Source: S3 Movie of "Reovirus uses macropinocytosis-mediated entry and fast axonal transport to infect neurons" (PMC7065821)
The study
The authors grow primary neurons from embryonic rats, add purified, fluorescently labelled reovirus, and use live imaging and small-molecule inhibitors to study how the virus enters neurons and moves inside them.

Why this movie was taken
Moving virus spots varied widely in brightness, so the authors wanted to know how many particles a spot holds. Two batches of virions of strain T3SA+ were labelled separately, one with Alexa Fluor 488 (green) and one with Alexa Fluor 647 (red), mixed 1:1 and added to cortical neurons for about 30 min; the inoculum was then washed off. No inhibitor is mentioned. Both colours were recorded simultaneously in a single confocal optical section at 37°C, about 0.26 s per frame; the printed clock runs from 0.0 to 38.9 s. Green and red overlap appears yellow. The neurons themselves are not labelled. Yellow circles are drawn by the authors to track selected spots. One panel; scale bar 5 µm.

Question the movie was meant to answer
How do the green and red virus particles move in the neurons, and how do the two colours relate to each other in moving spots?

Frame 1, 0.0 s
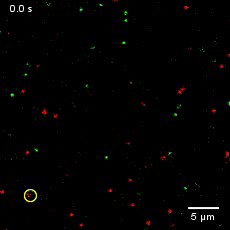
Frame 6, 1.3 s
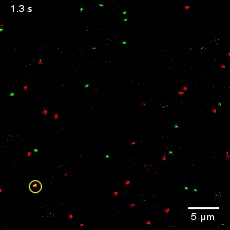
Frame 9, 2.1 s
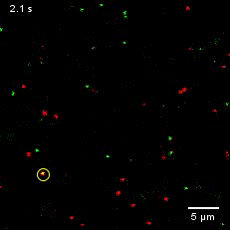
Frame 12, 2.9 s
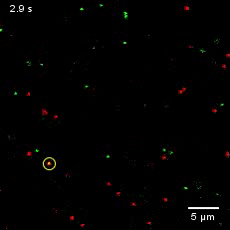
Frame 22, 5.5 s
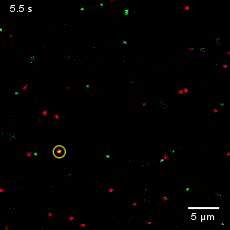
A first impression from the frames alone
One path is reused in the same direction by differently loaded carriers about 30 s apart. Seen: the first dual-label carrier (0 to 7.8 s), an Alexa 647-only carrier (about 30.8 to 34.2 s) and the advancing Alexa 647 and Alexa 488 carriers at the end (about 36.5 to 38.9 s) occupy nearly the same line, by eye within about 0.5 µm, and all make net progress the same way. The Alexa 647-only carrier also dims at 35.5 s, near where the first carrier began to fade after 7.8 s. My earlier notes treated these as unrelated runs. Inference: this is one neurite or microtubule bundle whose polarity and motor set favour one direction whatever the virion load, and the shared fading place supports a track leaving the optical section rather than virion loss. Established: axonal microtubules have uniform polarity, so a consistent direction would fit retrograde or anterograde transport in one axon.

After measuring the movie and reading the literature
Four virus carriers reuse one line, same direction
On one line in one movie, four of four measured virus carriers, holding differently coloured particles, made net progress the same way within 39 seconds, which is ordinary serial traffic of a kind the paper's own figures plot; a second reused line in the same movie carried opposite-direction runs.

Three tests this claim needs did not succeed: a chance null for path overlap, a whole-field direction count, and a count in the other movies. What follows is one line in one movie.

Virus-carrying spots move along processes that are unlabelled here, so paths are inferred from the spots. The first reader proposed that carriers with different virus loads share one path, one direction and one fading place.

The shared path is real for four of four tracked carriers. A carrier with both colours runs up from the lower left for 8.4 s. About 22 s after it is lost, a red-only carrier enters at the same point, then another red one, then a green one. They lie 0.26-0.53 µm from the first curve; stationary spots shifted by about 0.37 µm meanwhile, with wide scatter, and correcting for this leaves 0.08-0.19 µm. That fits one thin neurite or a tight bundle, but a label is needed to show it.

All four make net progress the same way, though the first backs up 1.4 µm and the third pauses with small back-steps. Four unbiased carriers would agree 1 time in 8. Of four lines drawn by hand, two were reused; the other carried a downward run and, at the end, an upward run. This is either two carriers or one returning. So one-way use is not a rule of this field, and polarity and motor set are untested. The authors say direction cannot be ascertained in these cultures. Colour is also not load: a one-colour spot may hold several virions.

The shared fading place is not supported. The first carrier is bright where the red one stops and dims, and disappears about 2.7 µm further on. Each loss may still be a focus change; that was not tested.

The finding is ordinary. Figure 4B of the paper is a two-colour kymograph with a green, a red and a yellow carrier following one line the same way. Figure 3C shows this in one colour, and the Methods count particles 'along each trajectory'. Serial one-way endosome traffic in single axons is known for another cargo. In S1, author-drawn tracks overlie each other by eye, without direction.

The one detail not seen in print is that a paused red carrier leaves as the green one arrives, with about 1.9 µm between them for 2 s. It is a single event with no control, best treated as coincidence.

A membrane or tubulin label with the soma in view would decide polarity and whether this is one axon or several.

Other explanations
1) Chance overlap of unrelated neurites: B follows A for over 12 µm with its curvature, but the null test did not run. About 5%, judgement.
2) Two or more parallel neurites within about 0.3 µm: not excluded without a membrane label; about 20%, and overlaps with the 'tight bundle' wording.
3) Stage drift or repeated frames: drift (about 0.37 µm) separates the tracks rather than joining them; no repeated frames, smallest mean frame difference 0.81. Rejected.
4) One carrier returning unseen: B and C are distinct (B is still faintly visible when C is present); A had both colours, D entered green while C was in view. Unlikely, under 5%.
5) No directional bias, same direction by luck: 1 in 8 for four carriers; supported by the opposite-direction upper-right line. Not excluded by this movie alone.
6) One common fading place: against, A was bright where B faded. Separate focus loss, unloading or dimming cannot be told apart without z-stacks.

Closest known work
Nearest: PMC7065821 (source, opened). Same: Fig 4B plots differently labelled carriers moving one way along one line, Fig 3C does so in one colour. Left as new: only the drift-corrected lateral offsets for this particular line, and an opposite-direction reused line in the same field.
PMC5427517 (opened, passages): kymographs of many CTB carriers along a single axon, retrograde, no significant anterograde mobility, 'unidirectional axon bundles'. Same serial one-way flow; different cargo.
PMC7873188 (opened, passages): synaptic vesicle precursors pausing at microtubule ends in C. elegans, reversals in under 2% of pauses at random positions. Related to pausing only.
PMC5482975 and PMC6070286: abstracts in search results only, not opened.

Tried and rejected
Whole-field pair counting gave 325 'same' and 0 'opposite', but most tracks are fragments of the authors' yellow rings, and it missed the opposite-direction upper-right pair; neither count nor its null (mean 13.35) is used. First nearest-neighbour tracks of A and B failed, replaced by ring-masked centroids and velocity-predicted linking. E gave one point. Random-placement null, upper-right lateral offset and S1/S2/S4 tracking crashed and could not be rerun. A check returned nothing.

